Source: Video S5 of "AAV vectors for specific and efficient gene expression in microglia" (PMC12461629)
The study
The authors build adeno-associated virus (AAV) vectors meant to drive genes in microglia, the resident immune cells of the brain, using a mouse Iba1 promoter and microRNA target sequences. They inject them into mouse brain and examine which cells express the gene.

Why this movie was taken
To test whether the vector is useful for live imaging. The motor cortex of wild-type C57BL/6J mice was injected with AAV carrying GFP; 3-4 weeks later, acute coronal slices were filmed at room temperature by spinning-disk confocal microscopy. White is GFP, which marks the shape of expressing cells and does not report calcium. No stimulus is applied. Single panel. Each frame should be a maximum projection of a z stack (40-73 µm deep), so structures at different depths overlap. Stacks were taken every 6-9 s; the stated playback (15 frames per second, 120 times real time) implies about 8 s per frame. Scale bar 10 µm.

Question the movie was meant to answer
What, if anything, changes in the shape and position of the different parts of the GFP-labelled cells over time without stimulation?

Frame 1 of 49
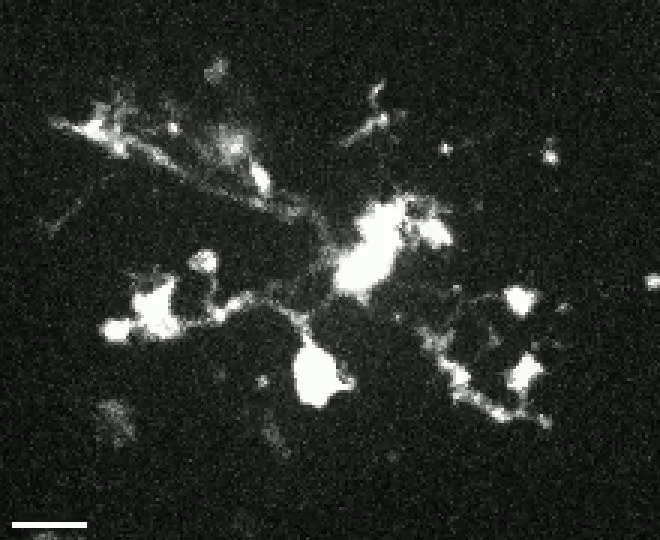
These GFP-filled structures are probably microglia, the brain's resident immune cells, in a slice of motor cortex. GFP fills the cytoplasm, so it reports cell shape, not calcium or activation. In intact brain, microglia keep their somata nearly still while actin-driven processes extend and retract over minutes, sampling synapses, vessels and debris. Extracellular ATP, sensed through P2Y12 receptors, can direct those processes toward damage, but baseline surveillance does not need P2Y12 and is supported by the THIK-1 potassium channel (PMC5783715). With no stimulus applied, the movie asks whether cells carrying the vector still move this way, and which parts move. Slicing injures tissue and releases ATP, and room temperature probably slows motility, so this baseline may not be fully resting.

Two saturated bodies are candidate somata: an elongated one about 14 µm long at the centre, possibly a soma merged with a thick process, and a pear-shaped one 8–9 µm long below it. The pear's narrow pole enters a Y-shaped junction. One limb runs to a swollen mass with lobes, and the other, thinner, reaches the central body. The pear is called the lower cell or lower soma here, but it could be a second cell overlapping in depth or a large swollen ending of the central one, because saturation hides any nucleus. Other branches are few, thick and uneven, and several end in bulbs 3–5 µm wide instead of fine twigs. That suggests a partly retracted or reactive state, though dim filopodia could be missed. Beside the central body, thin GFP-filled membrane surrounds a dark gap, perhaps a ruffle or phagocytic cup, or simply overlapping branches in the projection. One frame cannot show which parts are moving.

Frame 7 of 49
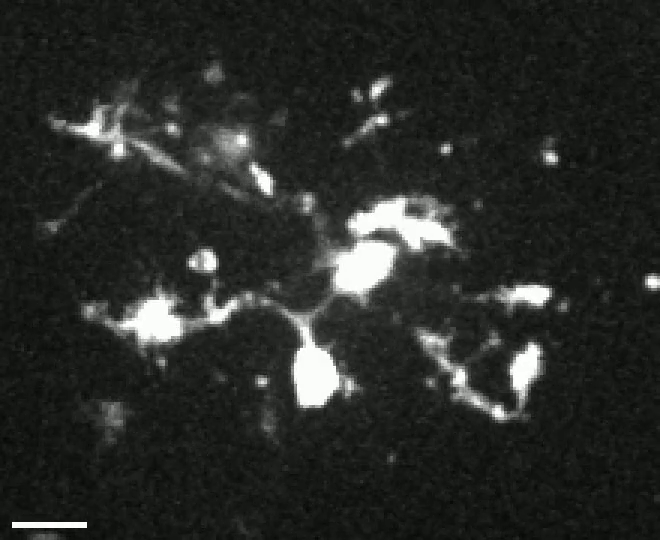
Over roughly 48 s without a stimulus, these probable microglia rebuild their peripheral protrusions while the cell bodies stay in place. Beside the central cell, the thick sheet spreads into an arc, and its broad bridge to the body thins until a dark seam runs between them, with only a dim contact left at one corner. This corrects the first note: the 14 µm body was a roughly 9 µm soma overlapped by or joined to this sheet. The sheet is therefore probably still attached, by that contact or by a link hidden in depth, though it could belong to another cell.

Elsewhere, bulbs are mobile endings rather than fixed swellings. One stretches outward about 2 µm, the bulb at the far end of the lobed mass thins into a process reaching a similar distance, and a neighbouring side tip withdraws. Simultaneous gain and loss suggests local actin assembly and disassembly, perhaps with myosin contraction, rather than whole-cell migration or slice drift. At 2–3 µm/min, room temperature has not stopped fast motility.

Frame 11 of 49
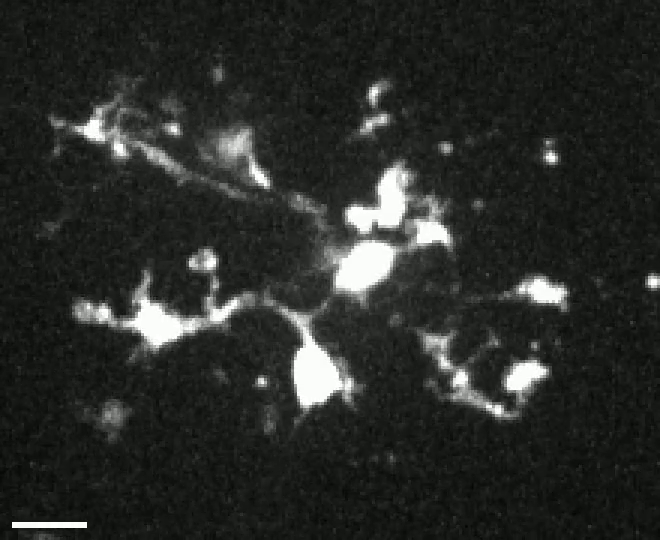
The central cell folds and refolds its membrane sheet over about 32 s while the somata hold position. The sheet rejoins the soma through a thick bridge within one frame, curls a lobe around a dark gap that nearly fills, then loses the bridge again. This favours a sheet still anchored to this cell over the neighbouring cell considered earlier, though overlap in the projection remains possible. A lobe then projects about 4 µm farther from the soma within about 8 s. That is very fast for tip growth, so a ruffle swinging or unfolding is more likely. The gap could be fluid or debris being sampled, but no uptake is visible.

The lobed mass exchanges its fuzzy fringe for one persistent spike, and the lower soma puts out a fine spike from its base. Actin is probably being redistributed locally, with some protrusion at the soma surface too. A bulb advances about 2 µm, and a fine distal process fades, by retraction or by leaving the imaged depth.

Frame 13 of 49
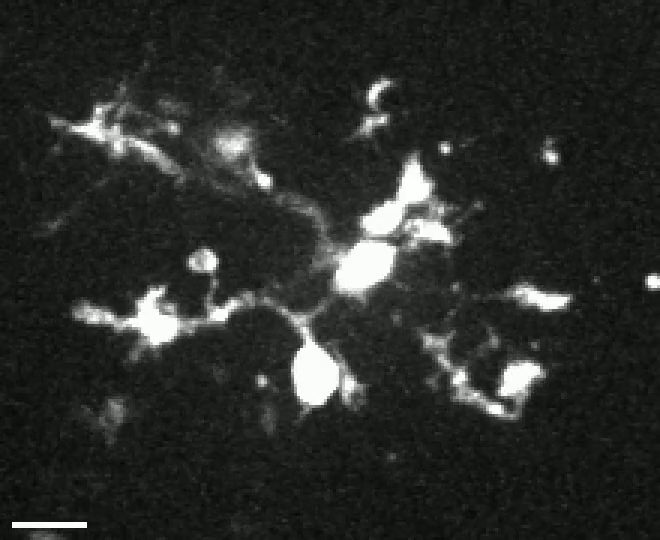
The central cell's membrane sheet keeps remodelling while both somata stay put. Over about 16 s its separate lobes merge into one thick fold, then become two masses joined at a waist. The outer mass reaches about 2 µm farther from the soma and the inner one presses close, leaving a narrow dark seam. Passing through a merged form favours unfolding and cytoplasm flow within one ruffle, probably driven by actin and myosin, over tip growth.

Fine protrusions prove short-lived. The lobed mass's spike, called persistent earlier, gives way to a shorter, broader lobe, and the lower soma's basal spike shortens as its base rounds up. The bulb to the central cell's side lengthens again, still trailing a thin stalk. Meanwhile faint distal threads become visible, by extension or by entering the imaged depth.

A distal ending curls into a clearer crescent, and a stalked bulb keeps a dark centre. Both could be macropinocytic or phagocytic cups, but no closure or cargo uptake is visible.

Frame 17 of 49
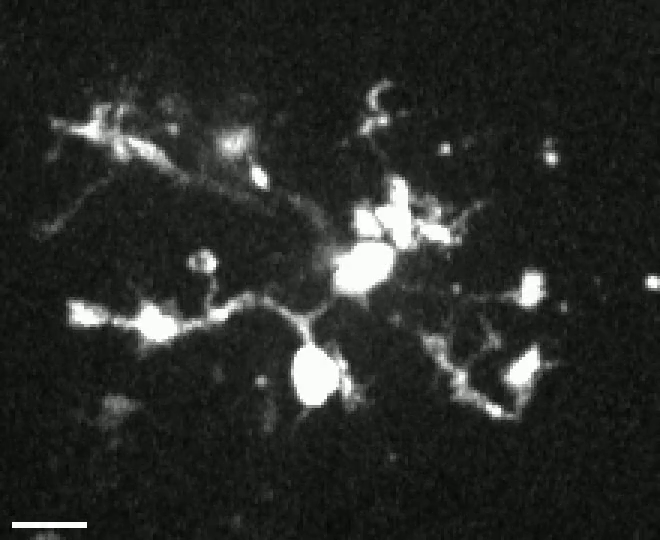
The cells now pull several endings inward while both somata stay put. The side bulb that had lengthened earlier withdraws its far edge about 3 µm over about 24 s and rounds into a knob, which by the end stands upright as a short bar across its stalk. As it does, a faint beaded thread shows between it and the central soma, so it probably belongs to that cell. At the far end of the lower cell's long process, a ragged tip likewise gathers into a compact bulb, and the lobed mass loses its tall lobe. Some bulbs may therefore be process endings caught in retraction, with actomyosin contraction pooling cytoplasm as the sheet folds in.

The central ruffle drops its outer lobe about 3 µm, briefly joins the soma and side folds, then splits again. That reversibility fits repeated folding, though overlap in depth could mimic fusion.

Protrusion continues: the distal cup opens, closes down to a spindle and sends out a fine filopodium. The crescent and the stalked ring have not closed, which gives no support for uptake.

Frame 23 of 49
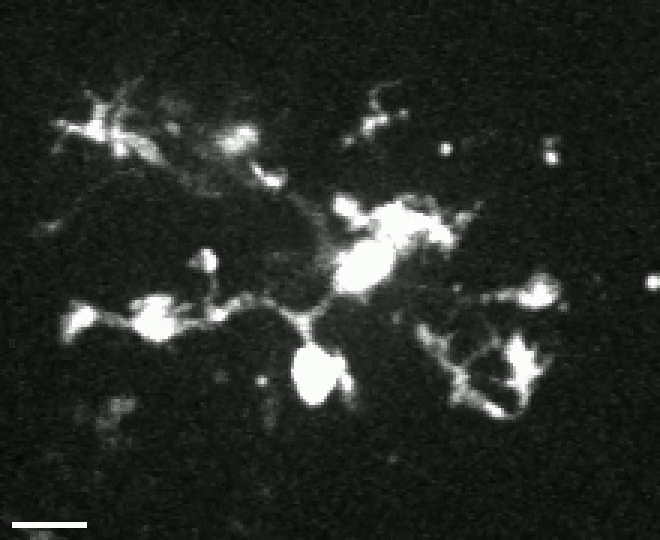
The cells swing back from retraction to spreading over about 48 s, with both somata and nearby GFP spots holding still, so local remodelling explains this better than drift. The compact side knob lengthens, tilts, then lies along its stalk with its outer edge about 2 µm farther out, while the stalk nearest it thickens. The distal spindle broadens, then breaks into several short spikes. Rounded endings are therefore a reversible phase, probably cytoplasm pooled by contraction and then pushed out again by actin assembly.

The central ruffle rejoins its soma midway and stays joined. Its tall lobe flattens while a side lobe reaches outward and rounds into a necked bulb, suggesting cytoplasm moving between folds.

The upper distant process grows fine filopodia-like spikes about 3 µm long, adding surveillance-like probing at its tip, while its shaft fades, perhaps leaving the imaged depth. The stalked ring's dark centre mostly fills in. This could be cup collapse, closure or tilting, and no cargo is visible.

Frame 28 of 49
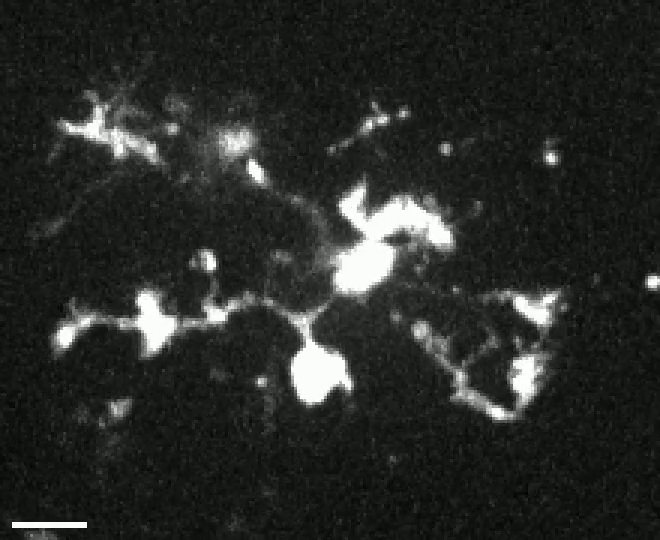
The cells keep recycling the same protrusions over about 40 s, with somata and main branches holding position. The central ruffle's necked bulb elongates and merges with the neighbouring fold into one band, which separates from the soma, then rejoins through a narrow neck and arches over a dark gap. Its free lobe ends about 2–3 µm farther out. These reversals again suggest a hinged, folding sheet, probably reshaped by actin and myosin, though overlap in depth could mimic joining.

The distal ending compacts, opens into prongs and closes again, while the side knob becomes a bar, then forks. They change out of step, as expected from local control. Near the upper distant process, long spikes shorten or fade; another small ending loses its hook but extends a thread about 2–3 µm.

The stalked ring's dark centre reappears, so its earlier filling was probably tilting or partial collapse, not completed uptake.

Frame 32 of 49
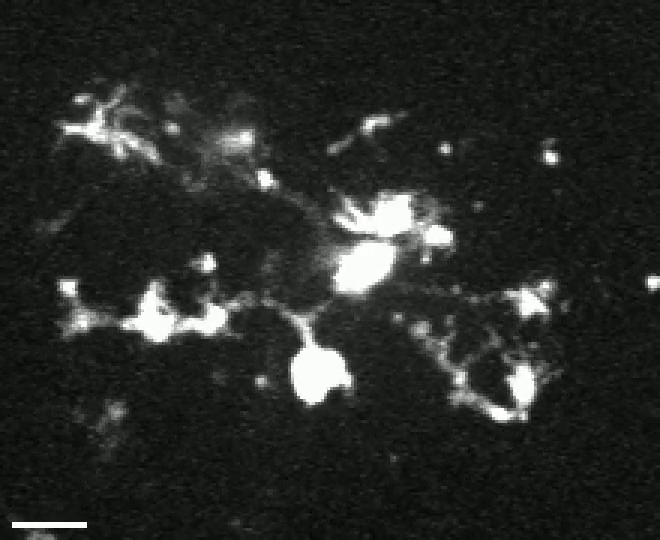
The cells now move from folding broad sheets toward making narrow projections, while both somata stay anchored. Over about 32 s the central ruffle's arch gathers into a compact mass and its dark gap mostly closes. Its tall lobe sharpens, collapses, then is replaced by several fingers on the same flank, while the outer lobe narrows to a dim neck and drops a fine spike. Bundled actin probably replaces branched, sheet-forming networks locally, though a sheet turned edge-on could look similar.

The lower cell's long process changes direction at its tip: the terminal bulb empties as the end forks, and a new knob appears on the opposite prong, roughly 6–7 µm away. Meanwhile a swelling forms at the base of the stalked ring. Both fit cytoplasm being redistributed within one process.

The distal spindle probes with fine threads, one of which briefly seems to span the gap to the side knob. It then throws out a spike about 5 µm long that shrinks to short filaments within one frame, typical of exploratory filopodia. The stalked ring fills again, weakening the case for a stable phagocytic cup.

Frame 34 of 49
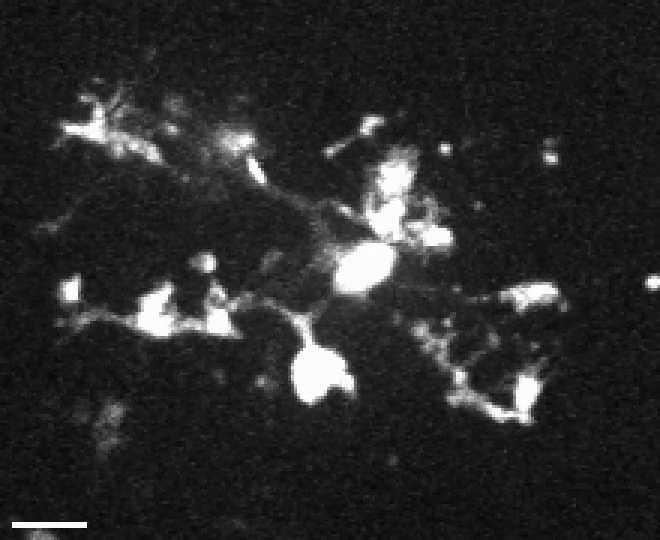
The central cell throws its ruffle outward while its soma stays put: the compact mass elongates over about 16 s, then separates into a rounded outer lobe linked to its base by a dim neck and fine strands. The outer edge ends about 6 µm farther out, mostly gained in the last 8 s. That is too fast for ordinary actin-driven tip growth, so a folded sheet probably swung open, or contraction squeezed cytoplasm outward as in a bleb. The base rejoins the soma through a narrow contact.

The fingers on its flank merge, leaving one arm, so the turn toward narrow projections noted earlier was brief. That arm now lines up with the thin process to the elongating upper bulb, perhaps one branch of this cell, though overlap is possible.

The side knob's fork closes into a bar that swings on its stalk. On the lower cell, the old terminal bulb thins further as the opposite knob lengthens, supporting cytoplasm redistribution between prongs.

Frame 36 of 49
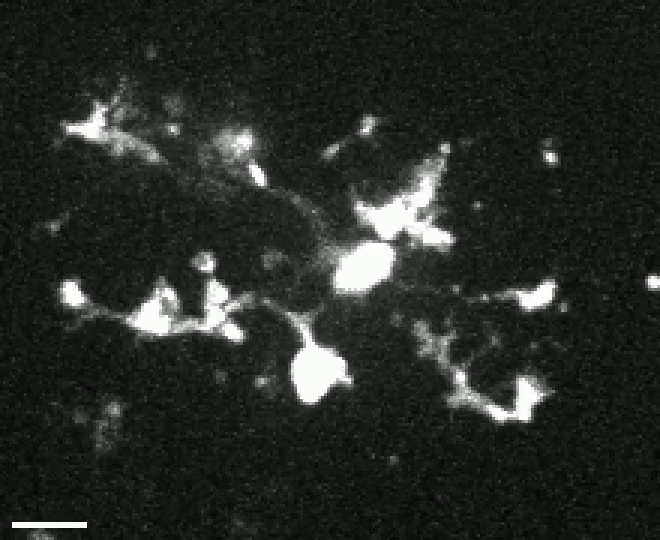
The central cell swings its ruffle sideways and reopens it as a flat sheet while both somata stay in place. Within about 8 s the rounded outer lobe becomes a streaked fan with one bright edge, then a tapered arm ending about 6 µm to the side of the old lobe; a short horn forms opposite. This favours a hinged, folding sheet over the bleb considered earlier. The arm now meets a small GFP spot that was already there, perhaps by chance overlap in depth; no uptake is visible.

The thin process to the upper bulb now curves to the soma's flank, apart from the ruffle, so its earlier alignment with the ruffle's arm was probably overlap.

The side knob's inner end draws outward about 2 µm, leaving a beaded stalk while its outer edge holds, suggesting cytoplasm pooling at the tip. On the lower cell's process, the new knob gains a visible link to the branch, supporting two prongs of one process, and the lobed mass opens around a dark gap.

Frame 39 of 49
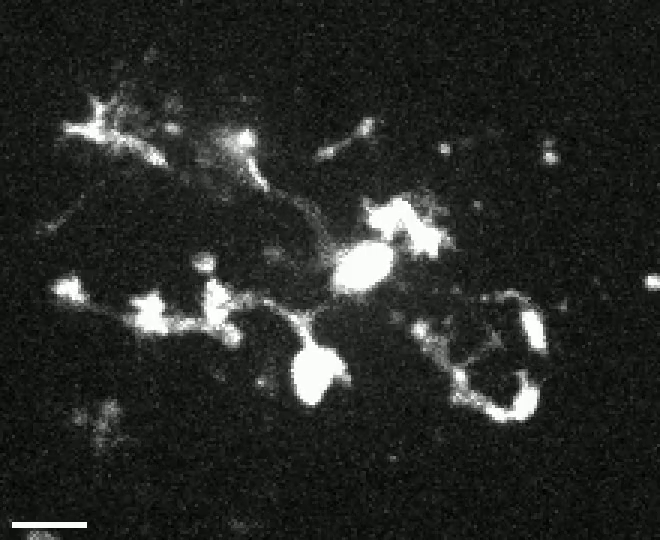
The central cell sweeps its ruffle back toward the soma and folds it up, while both somata hold position. Over about 24 s the tall arm leaves the small GFP spot, stiffens into a bright edge bordering a dim fan, bends over a dimmer centre, then gathers into a zigzag fold beside the soma. The spot stays where it was, so the earlier contact was brief touch or overlap in depth, not uptake. The dim area probably marks thin membrane and the bright bands folded or cytoplasm-filled edges, consistent with a hinged sheet.

The side process turns sharply at its end. Its knob compacts, then lengthens at right angles to its stalk, its leading edge moving about 4 µm in the last 8 s, probably as cytoplasm flows into a swinging tip. The neighbouring distal ending drops its side spikes and raises a thin prong. The two now lie only 2–3 µm apart without touching; attraction is only a guess.

The lower cell's lobed mass closes its gap, another reversible fold.

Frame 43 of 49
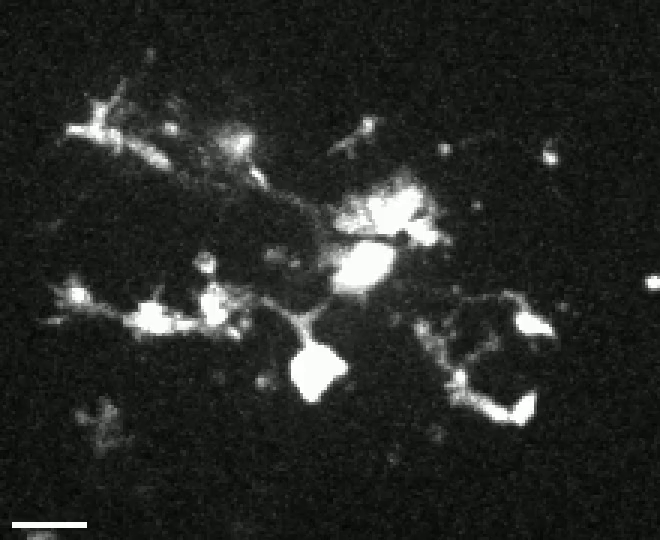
The central cell presses its ruffle against the soma, then reopens it as a broad fan, while both somata hold position. Over about 24 s the zigzag fold joins the soma and straightens into a continuous band. Within the last 8 s a dark seam separates them again and dim membrane spreads about 4 µm along the soma's flank. A sheet unfolding or rotating on a narrow attachment explains this speed better than new actin growth, though a link hidden in depth is only inferred.

The side knob first reaches toward the distal ending, then compacts and swings away, widening the gap to about 7 µm. That weakens the earlier guess of attraction; each tip probably explores independently.

The lower soma absorbs its side spur into an angular outline, while the knob ending its long process sprouts fine spikes. The upper distant process also extends a filopodium-like thread about 4 µm long. Thin probing and broad folding thus run side by side, probably under separate local actin control.

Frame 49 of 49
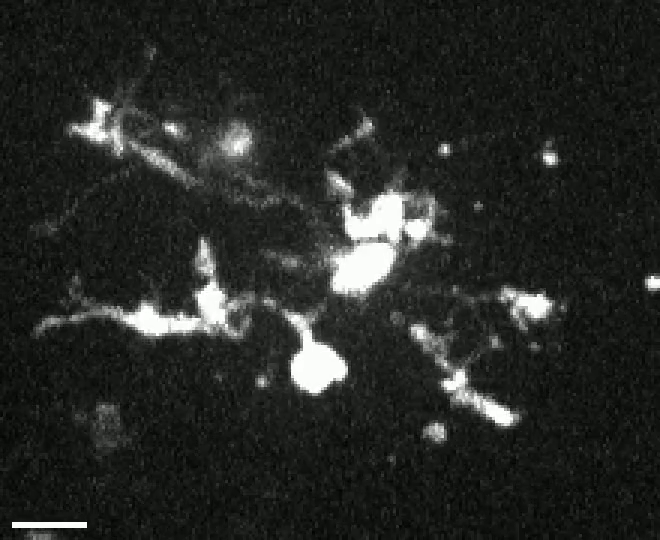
The cells end as they began, remodelling their endings around anchored somata. Over about 48 s the central ruffle breaks into lobes, bends into a bright arch and folds back against its soma, narrowing the seam. In the last 16 s it throws out a thin spike, then shows a filled rod whose tip lies about 5 µm beyond the nearest lobe, still joined by a dim neck.

The side knob briefly meets a fine twig on the distal ending's branch, at least in projection, but not its upright prong, which withdraws. The knob then swings back along its stalk. On the lower cell's long process, the end knob dissolves into spikes, then one slender process, and the stalked ring stretches about 2 µm into a tapered tip. That argues against a stable phagocytic cup. The lower soma rounds up, its base drawing in about 1 µm.

A rounded spot below the distal branch brightens steadily in place, probably a tip or fragment coming into the imaged depth or filling with cytoplasm.

Across roughly 6.4 min, unstimulated motility is local, reversible and without a shared direction, consistent with surveillance, probably driven by actomyosin. Slice injury may contribute, and shape alone cannot prove microglial identity.

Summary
One or two GFP-filled cells, probably microglia, keep their bodies anchored while continually reshaping their endings over about 6.4 min. The lower body joins the central one through a Y-shaped branch, so it may be a second soma or a large swollen ending. Known microglial surveillance relies on actin assembly and contraction; here these are inferred, because GFP shows only cell shape.

From 0 to 1.6 min, a membrane sheet beside the central soma separates, rejoins and folds, while bulbs extend and fine spikes come and go. Near 2.1 min several endings compact into knobs; by 2.9 min they spread again. At 3.6 min the sheet arches over a dark gap, then around 4.1 min briefly makes fingers. By 4.4 min it swings outward about 6 µm, and by 4.7 min it has reopened sideways as a fan and arm. It folds back by 5.1 min, reopens at 5.6 min, and is pressed against the soma at 6.4 min. Meanwhile the lower cell's process shifts cytoplasm between prongs: a terminal bulb thins, an opposite knob grows and then dissolves, and the process ends as one slender extension. Main branches mostly hold their course.

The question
The movie answers this clearly for visible shape and position: without stimulation, peripheral processes and the sheet beside the central soma extend, retract, fold and swing, while the somata stay in place. Frames 1, 13, 28, 36 and 49 show this best, with frames 10–11, 33–35 and 42–43 capturing the fastest changes of the sheet. Small GFP spots hold position within about 0.4 µm, arguing against slice drift. The lower soma loses its side spur and draws in its base by 1–2 µm, rounding by frame 49, but does not migrate. No common direction or net growth is evident. It only partly shows whether this is resting surveillance: slicing may stimulate motility, projection hides depth, and shape cannot prove identity.

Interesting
1. The central cell's ruffle moves about 4–5 µm in roughly 8 s, apparently on a narrow attachment. Another cell filmed in the same study also has bright folding endings around a still body. The ruffle could sweep tissue or sample fluid. I am fairly confident of the motion, less so of a hinge. Faster three-dimensional imaging with membrane and F-actin reporters, plus Arp2/3 or myosin inhibitors and fluorescent dextran, would test this.

2. The lower cell's lobed mass and terminal bulb lose signal after about frame 28 while the swelling at the base of the stalked ring roughly doubles, and the ring becomes a tapered tip. One process may share a limited cytoplasm or membrane supply. Confidence is moderate; saturation prevents measuring volume. Unsaturated volumetric imaging and local photoactivation of GFP would test transfer.

3. A rounded body 2–3 µm wide lies below the distal process in frame 49. It appears faintly near frame 40 and brightens in place, without visible travel from the process. A tip on an unseen neck, or a structure entering the imaged depth, fits this better than a fragment shed in view. Confidence in its origin is low; longer z-stacks with a membrane dye and photobleaching would test continuity.

